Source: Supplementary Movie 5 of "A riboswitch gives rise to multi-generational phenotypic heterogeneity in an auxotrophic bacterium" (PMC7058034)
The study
The authors examine how Lactococcus lactis, a bacterium that cannot make the amino acid methionine, regulates its uptake. It has a high-affinity methionine transporter, encoded by the met operon, and a low-affinity transporter, BcaP. They follow met promoter activity in single cells and colonies at different methionine concentrations.

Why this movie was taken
It tests a strain lacking a working high-affinity transporter (∆met; native met operon promoter deleted). The cells carry Pmet-gfp, the met promoter driving GFP, integrated elsewhere in the chromosome: brighter green means higher met promoter activity. Cells grow on a thin agarose layer of chemically defined medium with 1 mM methionine, at 30 °C; a companion movie uses 10 mM. Single panel, apparently an overlay of green fluorescence on a grey transmitted-light image. The general methods give one image every 10 min for 20 h, at 60x or 100x; exact timing for this file is not stated, and no clock or scale bar is visible in the frames supplied.

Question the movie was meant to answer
Without the high-affinity transporter, how strong is the met reporter signal at this methionine concentration, how does it compare from cell to cell, and does it change as the cells grow?

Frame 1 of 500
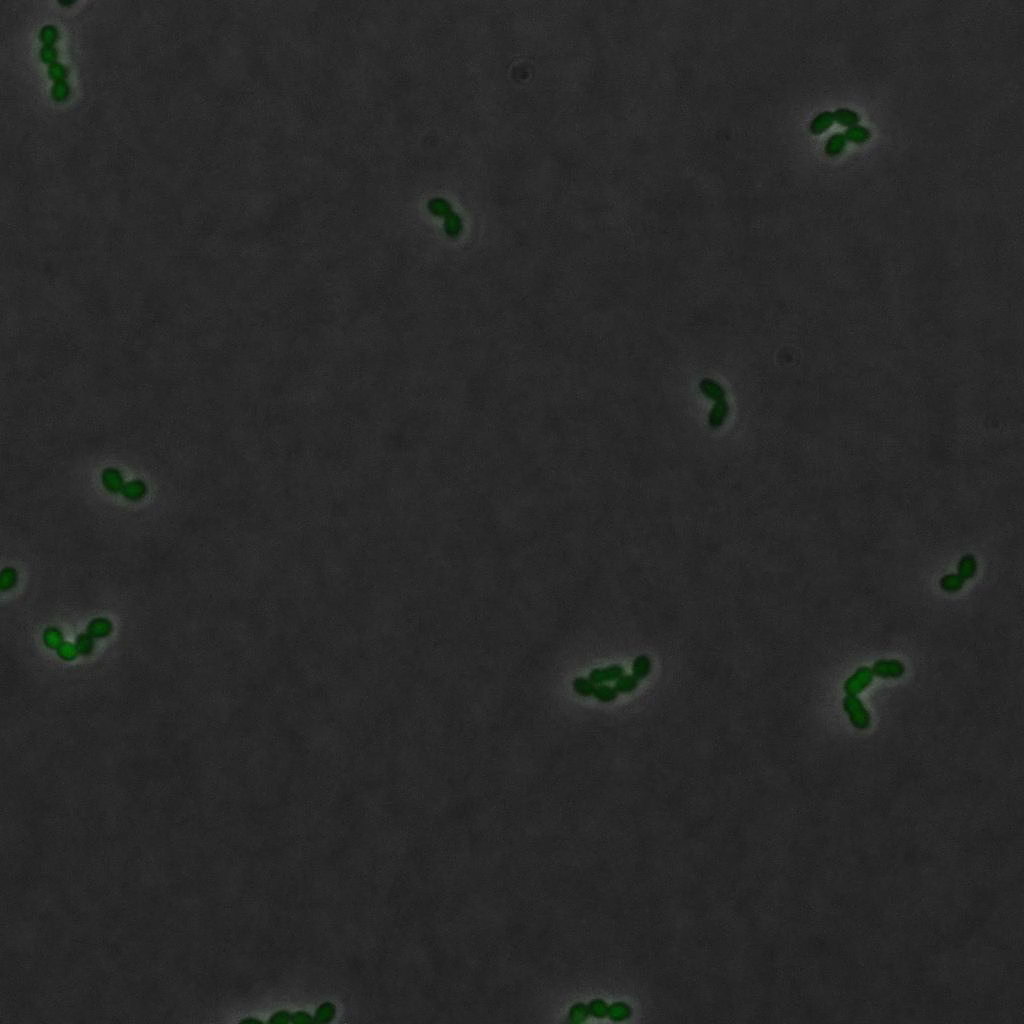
The ovoid *Lactococcus lactis* cells cannot make methionine, so protein synthesis and growth depend on importing it. Normally the met operon supplies a high-affinity ABC transporter that works when methionine is scarce. In this ∆met strain only BcaP remains, which prefers branched-chain amino acids, and in other work such a strain needed far more methionine than wild type, its yield tracking the supply between about 0.5 and 5 mM [PMC7375092]. So 1 mM is probably a scarce supply here. The met leader probably carries a T-box riboswitch, the kind of RNA switch that lets transcription read through when it binds uncharged tRNA [PMC5951919]. Pmet-gfp then reports whether the cells still register starvation, although inducing the promoter can no longer restore import, and whether all do so equally.

At the start, the cells are sparse founders in pairs and short chains, with daughters still attached after division, and some are constricted as if mid-division. Every cell carries reporter signal, mostly weak to moderate, so the population is neither fully off nor split into clear on and off groups. Levels do vary: in one bent four-cell chain, two neighbouring cells are distinctly brighter than their sisters, while some isolated pairs are dim. GFP is long-lived, so this starting signal probably reflects promoter activity in the preculture as much as the response to this medium.

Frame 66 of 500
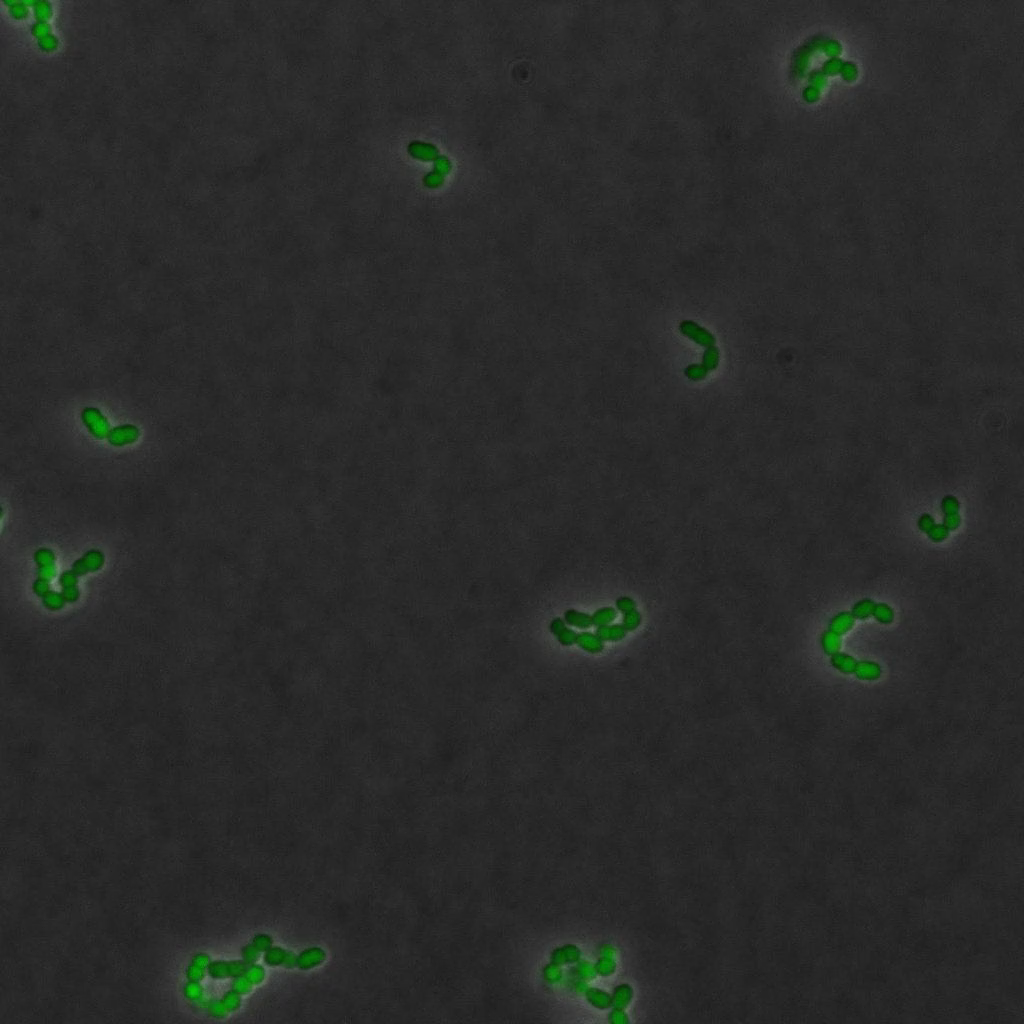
The cells are now making GFP faster than growth dilutes it, so the rising signal reports met promoter activity on this medium and not only carry-over from the preculture. Signal per cell climbs about 2.5-fold, and nearly every cell is brighter than at the start. The increase is slight at first and clearer in the later part of the interval, while the founders elongate, constrict and divide. BcaP probably brings in enough methionine for growth but leaves the cells sensing a shortage. In the companion movie at 10 mM, founders instead dim over the same frames while growing faster, so a general recovery of protein synthesis is not a sufficient explanation.

Growth is modest and uneven. Most groups have gained roughly one division or less: one pair has become four cells, two others have three because only one sister divided, and another pair has only lengthened. Signal strength still differs between groups. In the C-shaped chain, the two brightest neighbours lie where the brightest founder was and are probably its daughters, as expected if GFP and expression state are inherited. All cells respond, but to different degrees.

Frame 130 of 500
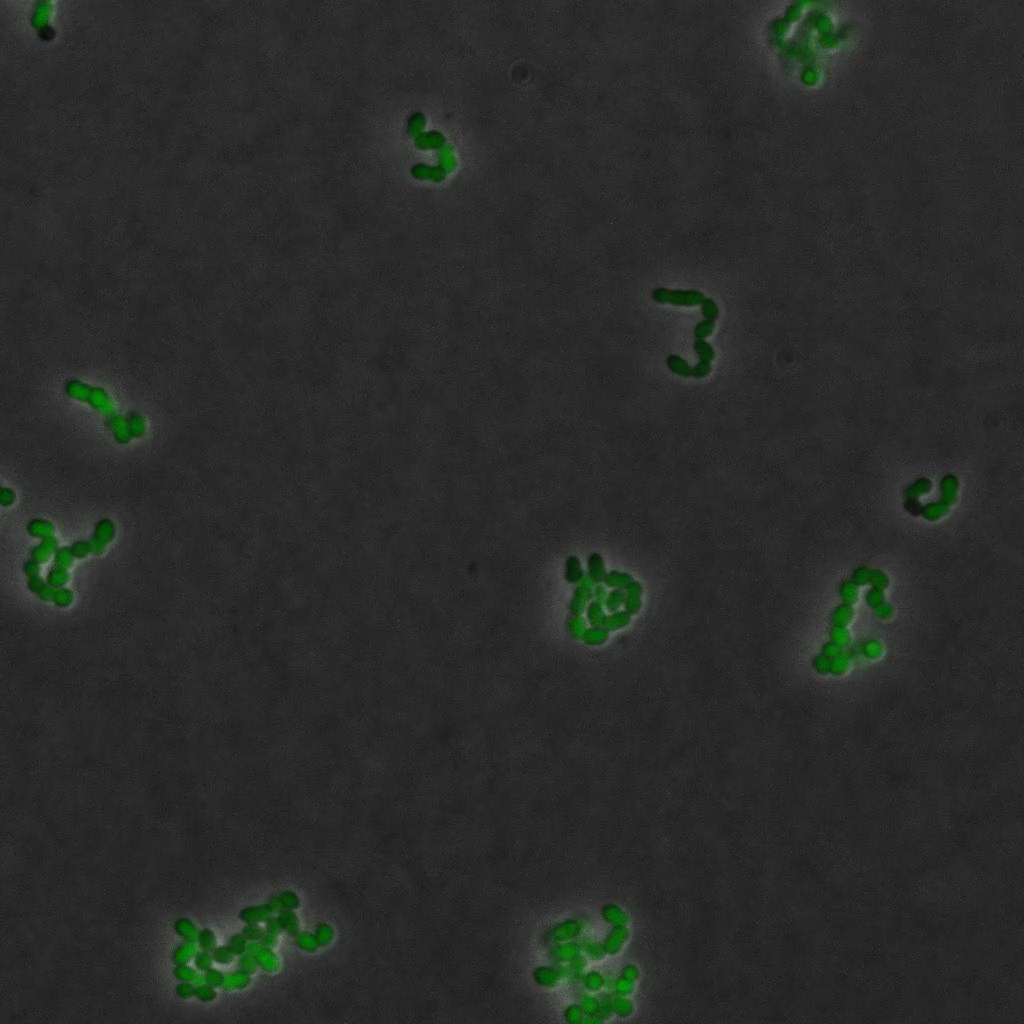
The cells stop building up GFP and start to dilute it. Reporter per cell peaks at about frames 75–90, then falls by 10–20% in most groups and by nearly a third in the three-cell chain with weak signal. From the peak to frame 130, total fluorescence in the weak lineage and in the central group rises only about 10–15% while they grow by roughly 30–50%, so net GFP production has dropped well below its early rate. The met promoter has probably been turned down after an initial surge, as BcaP-fed cells adjust, though bleaching could hide some synthesis. Daughters remain attached and chains buckle: the ten-cell central group has folded into a compact microcolony.

Levels still differ between lineages. The weak chain has grown to about eight cells and remains among the dimmest, whereas a brighter pair has reached only four or five. Faster growth may dilute GFP more, but two lineages cannot establish that link.

Two cells, one in the small hooked chain and one at the field's corner, lose nearly all signal within one or two images, both going dark by frame 94, while their neighbours keep theirs. That is too fast for dilution or promoter shut-off; their envelopes probably failed and leaked GFP, leaving dark cell bodies.

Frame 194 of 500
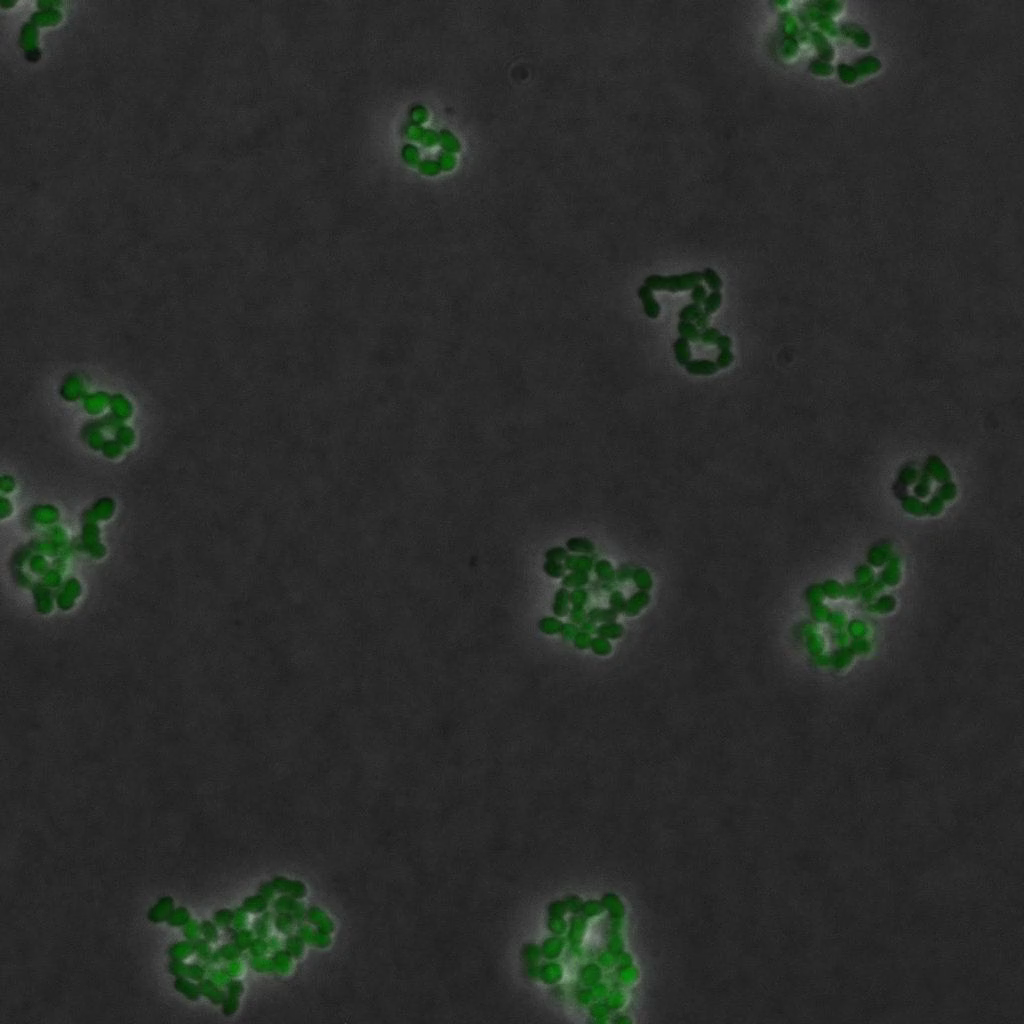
The cells still grow faster than they replace their GFP, so dilution continues. Most groups gain up to about one division, and signal per cell falls by about a quarter, clearly in the central microcolony, the long chain and the weak lineage. Total fluorescence per group nevertheless rises somewhat and every living lineage keeps signal, so the met promoter has probably slowed rather than shut off. BcaP may be supplying methionine well enough to ease the starvation signal, though bleaching could add to the dimming.

Differences persist: the weak chain roughly doubles and stays among the dimmest, while the short chain at the far side stays bright through its divisions, consistent with inherited expression levels. The glowing round cell in the neighbouring long chain may be standing on end, so its brightness need not mean a stronger promoter.

Attached daughters keep pushing chains into loops, and the hooked chain closes into a ring. Its dark cell and the corner one neither regain GFP nor visibly divide while their neighbours grow, supporting death.

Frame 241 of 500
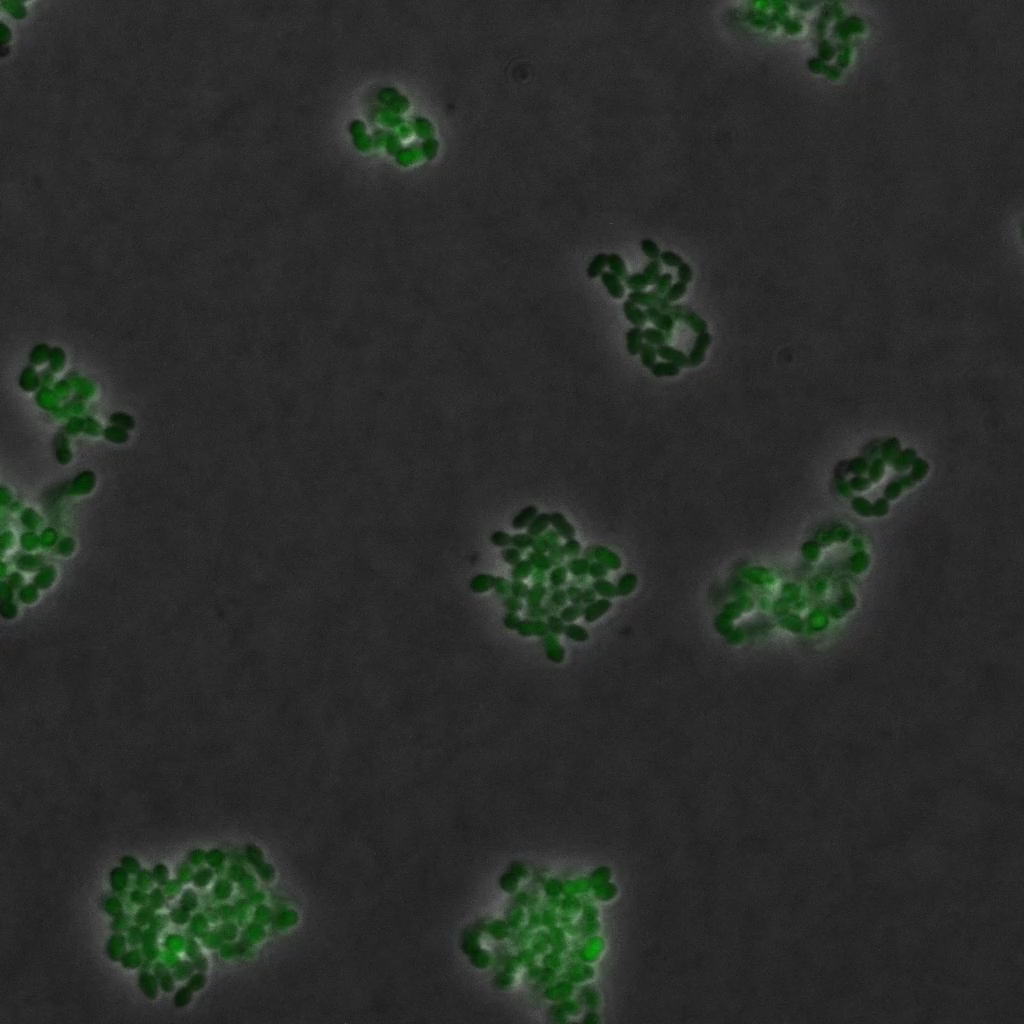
The cells keep synthesising GFP, but not quite fast enough to offset growth, so the met promoter probably remains active at a reduced level. In the flat central microcolony, where cells can be compared most fairly, signal per cell falls by about a fifth while cell number rises by roughly half; in the already dim weak lineage it slips by only about a tenth. There is no sign of promoter shut-off or renewed induction. BcaP presumably still supports growth without fully silencing the starvation response.

Division fills the gaps between folded chains: the central microcolony packs into a rounded cluster, and the weak chain thickens around its remaining loop. That lineage and the neighbouring ring stay dim, as expected if expression level is inherited.

The long chain beside the ring buckles partly out of focus, probably stacking cells, so brightness there and in the dense colony interiors cannot be read as stronger promoter activity. Its glowing cell stays round throughout, which fits a cell standing on end.

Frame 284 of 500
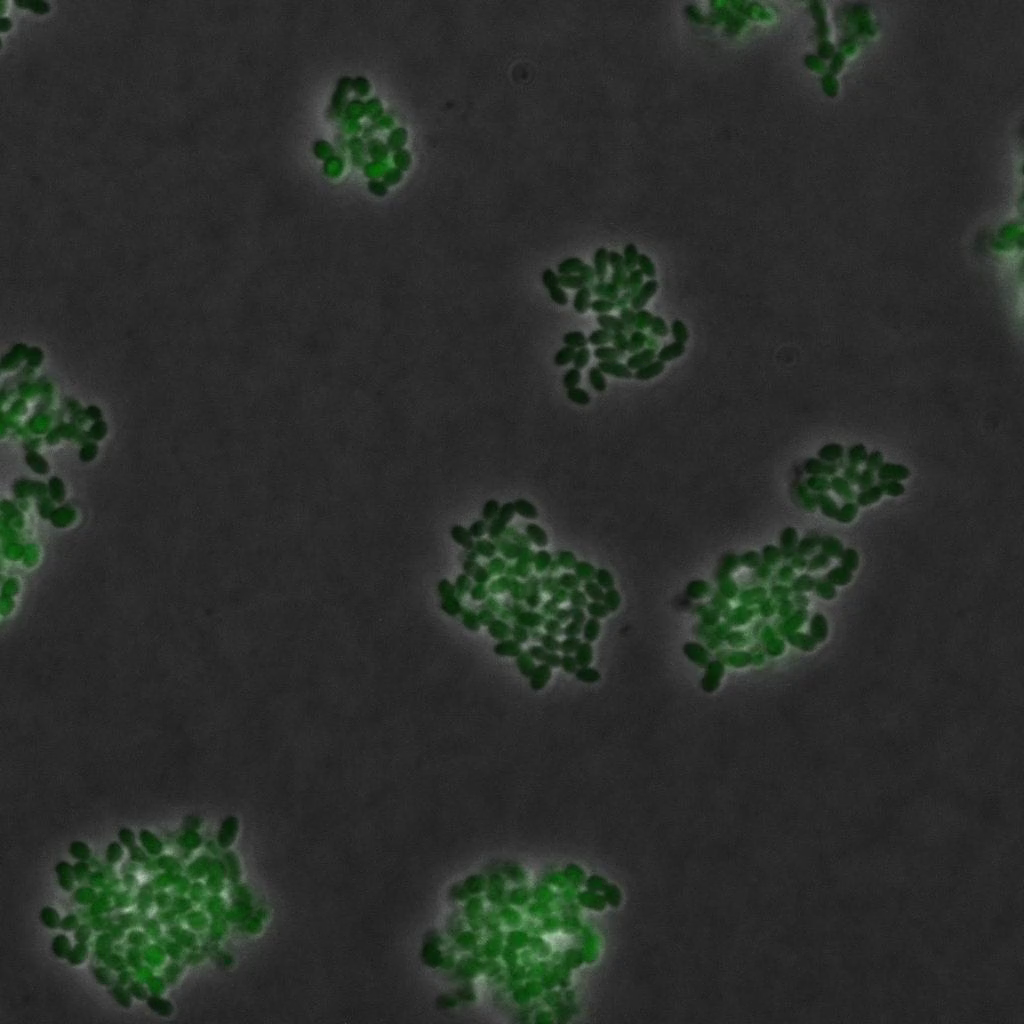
The cells keep dividing while replenishing most of their GFP, so the met promoter probably stays active at a low to moderate level, with no new induction or shut-off. The central microcolony gains roughly half again as many cells, yet its single-layer margin dims only slightly. Continued growth fits methionine entering through BcaP, although this movie does not measure uptake.

The weak lineage and the neighbouring former ring also multiply without catching up with the brighter groups, so differences in expression still appear inherited. The two large colonies look brightest in their blurred interiors and dimmer at their edges, probably because cells overlap there; this is not good evidence of methionine depletion at the centre.

Division pressure remodels the chains: the former ring fills in, while the weak lineage's loop fills and then splays open, probably because a link between daughters separates. In the long-chain group, the glowing round cell loses its distinctness as the group packs and spreads, supporting an effect of orientation or stacking.

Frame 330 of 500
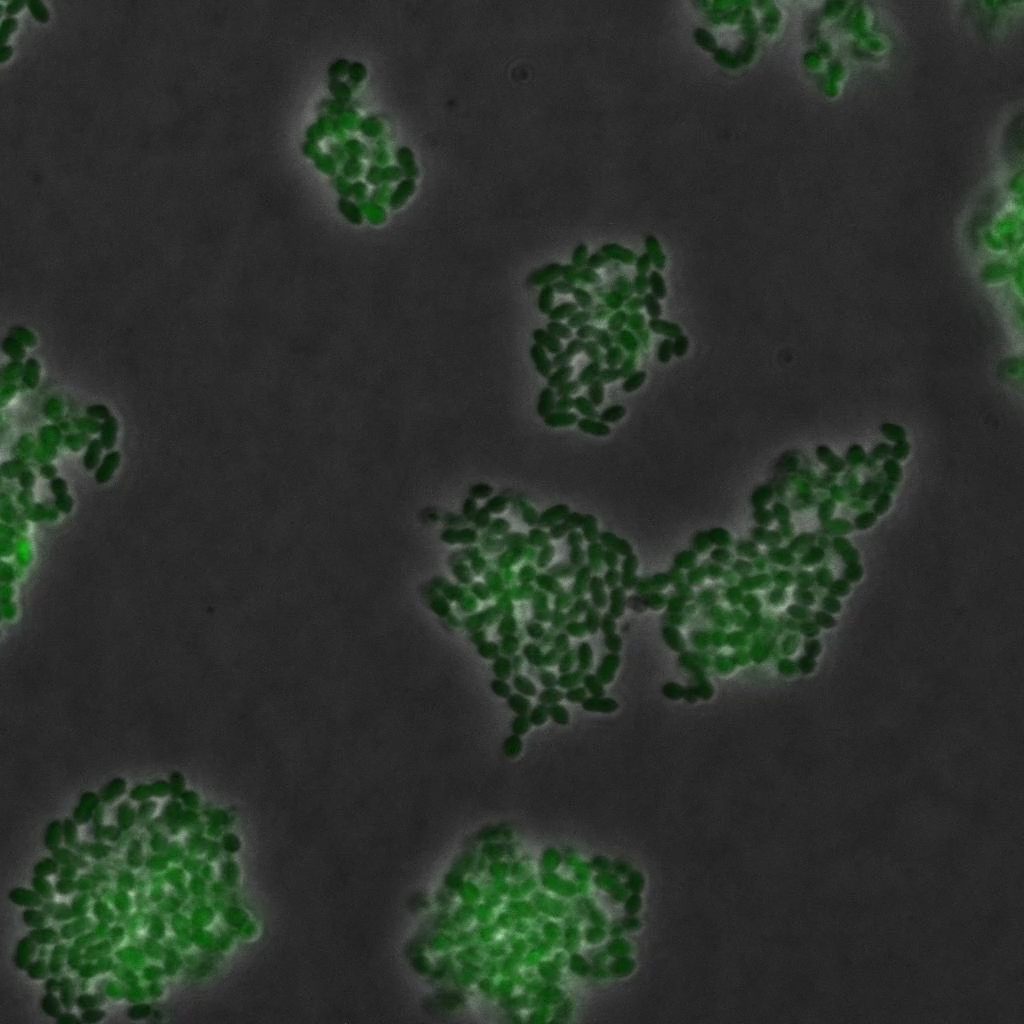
The cells now replace their GFP about as fast as they divide, so the met promoter probably remains active enough to hold a steady low level. Signal in single cells stays flat or edges up in the weak lineage. The central, long-chain, ring and weak groups together gain about 70% in total fluorescence while their area grows by about half, although stacking may inflate that gain. The long dilution has therefore paused. No lineage switches off or flares up, which argues against full relief of methionine starvation and against a sharply growing shortage.

Expansion now brings separate lineages together. The former ring joins the long-chain group early in the interval, and the central microcolony touches that group by the end, without visible induction where they meet. Crowding therefore has not yet altered expression detectably. As the long-chain group spreads flatter, its cells come to resemble the central microcolony in brightness, supporting stacking as a cause of its earlier glow, though dilution could contribute.

The weak lineage closes the cleft between its lobes and packs into one cluster, still among the dimmest. A dark body pushed ahead of the long-chain group stays without GFP, consistent with a dead cell.

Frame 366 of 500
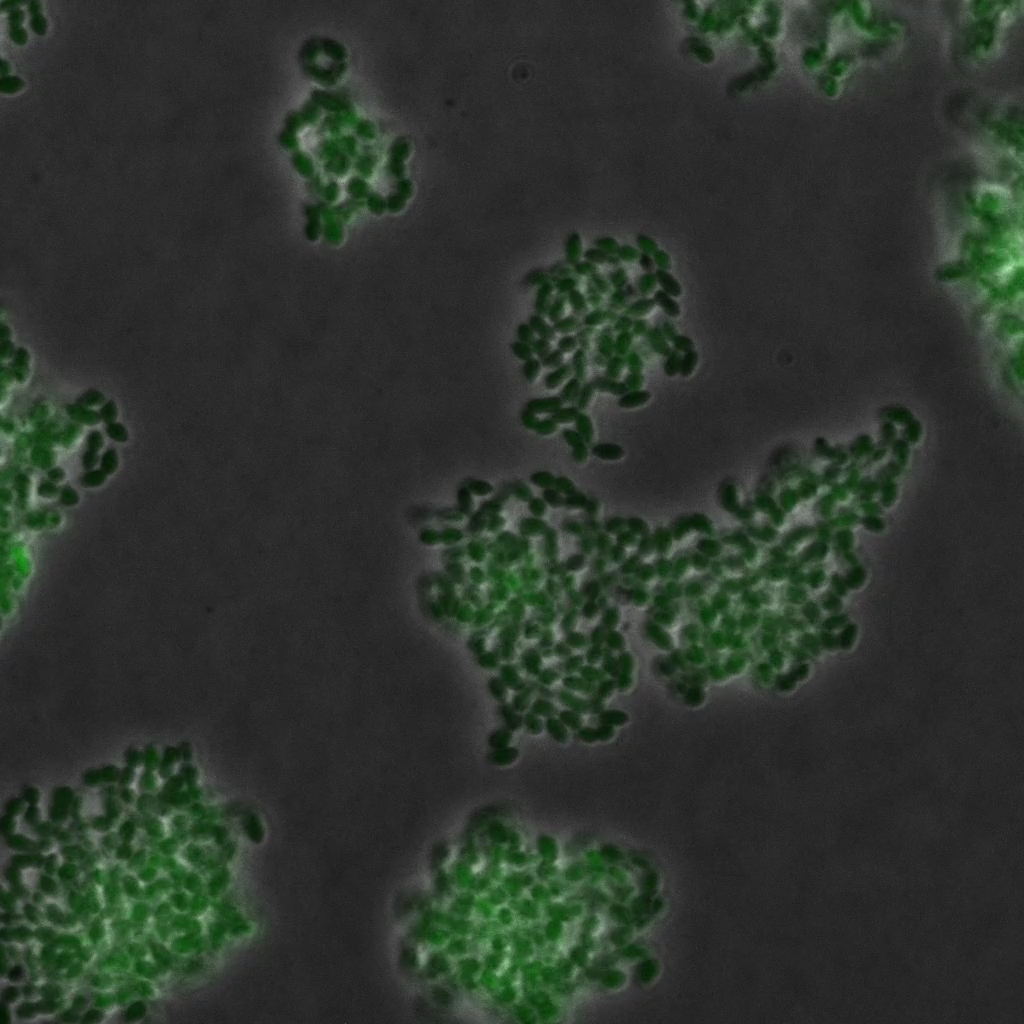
The cells begin to lose reporter signal while they still grow. Total fluorescence stops rising at about frame 344 in every colony that lies fully in view, then falls by roughly 5–8% by frame 366, and signal per cell drops by nearly a fifth. Dilution only spreads existing GFP among more cells and cannot lower a colony's total, so net GFP synthesis has probably fallen to little or nothing, leaving bleaching or acid quenching of GFP exposed. Cell number still rises by perhaps a quarter, more slowly toward the end. The weak lineage still lags the brighter groups.

Growth widens the contact between the central microcolony and the long-chain group into a continuous bridge, and cells there are no brighter than those elsewhere on the margins. If neighbours are competing for methionine, the shortage is not enough to raise reporter output visibly.

Cells still linked after division shape the edges: the stalk on the small upper colony loops into a ring, and the weak lineage pushes out a tail with a small loop toward the central microcolony.

Two cells inside the weak lineage go dark abruptly, one by frame 334 and a neighbour at about frame 351, among labelled cells. The first then shrinks and fades. That is too abrupt for dilution, so both probably lysed or became leaky, as suggested for the earlier dark cells.

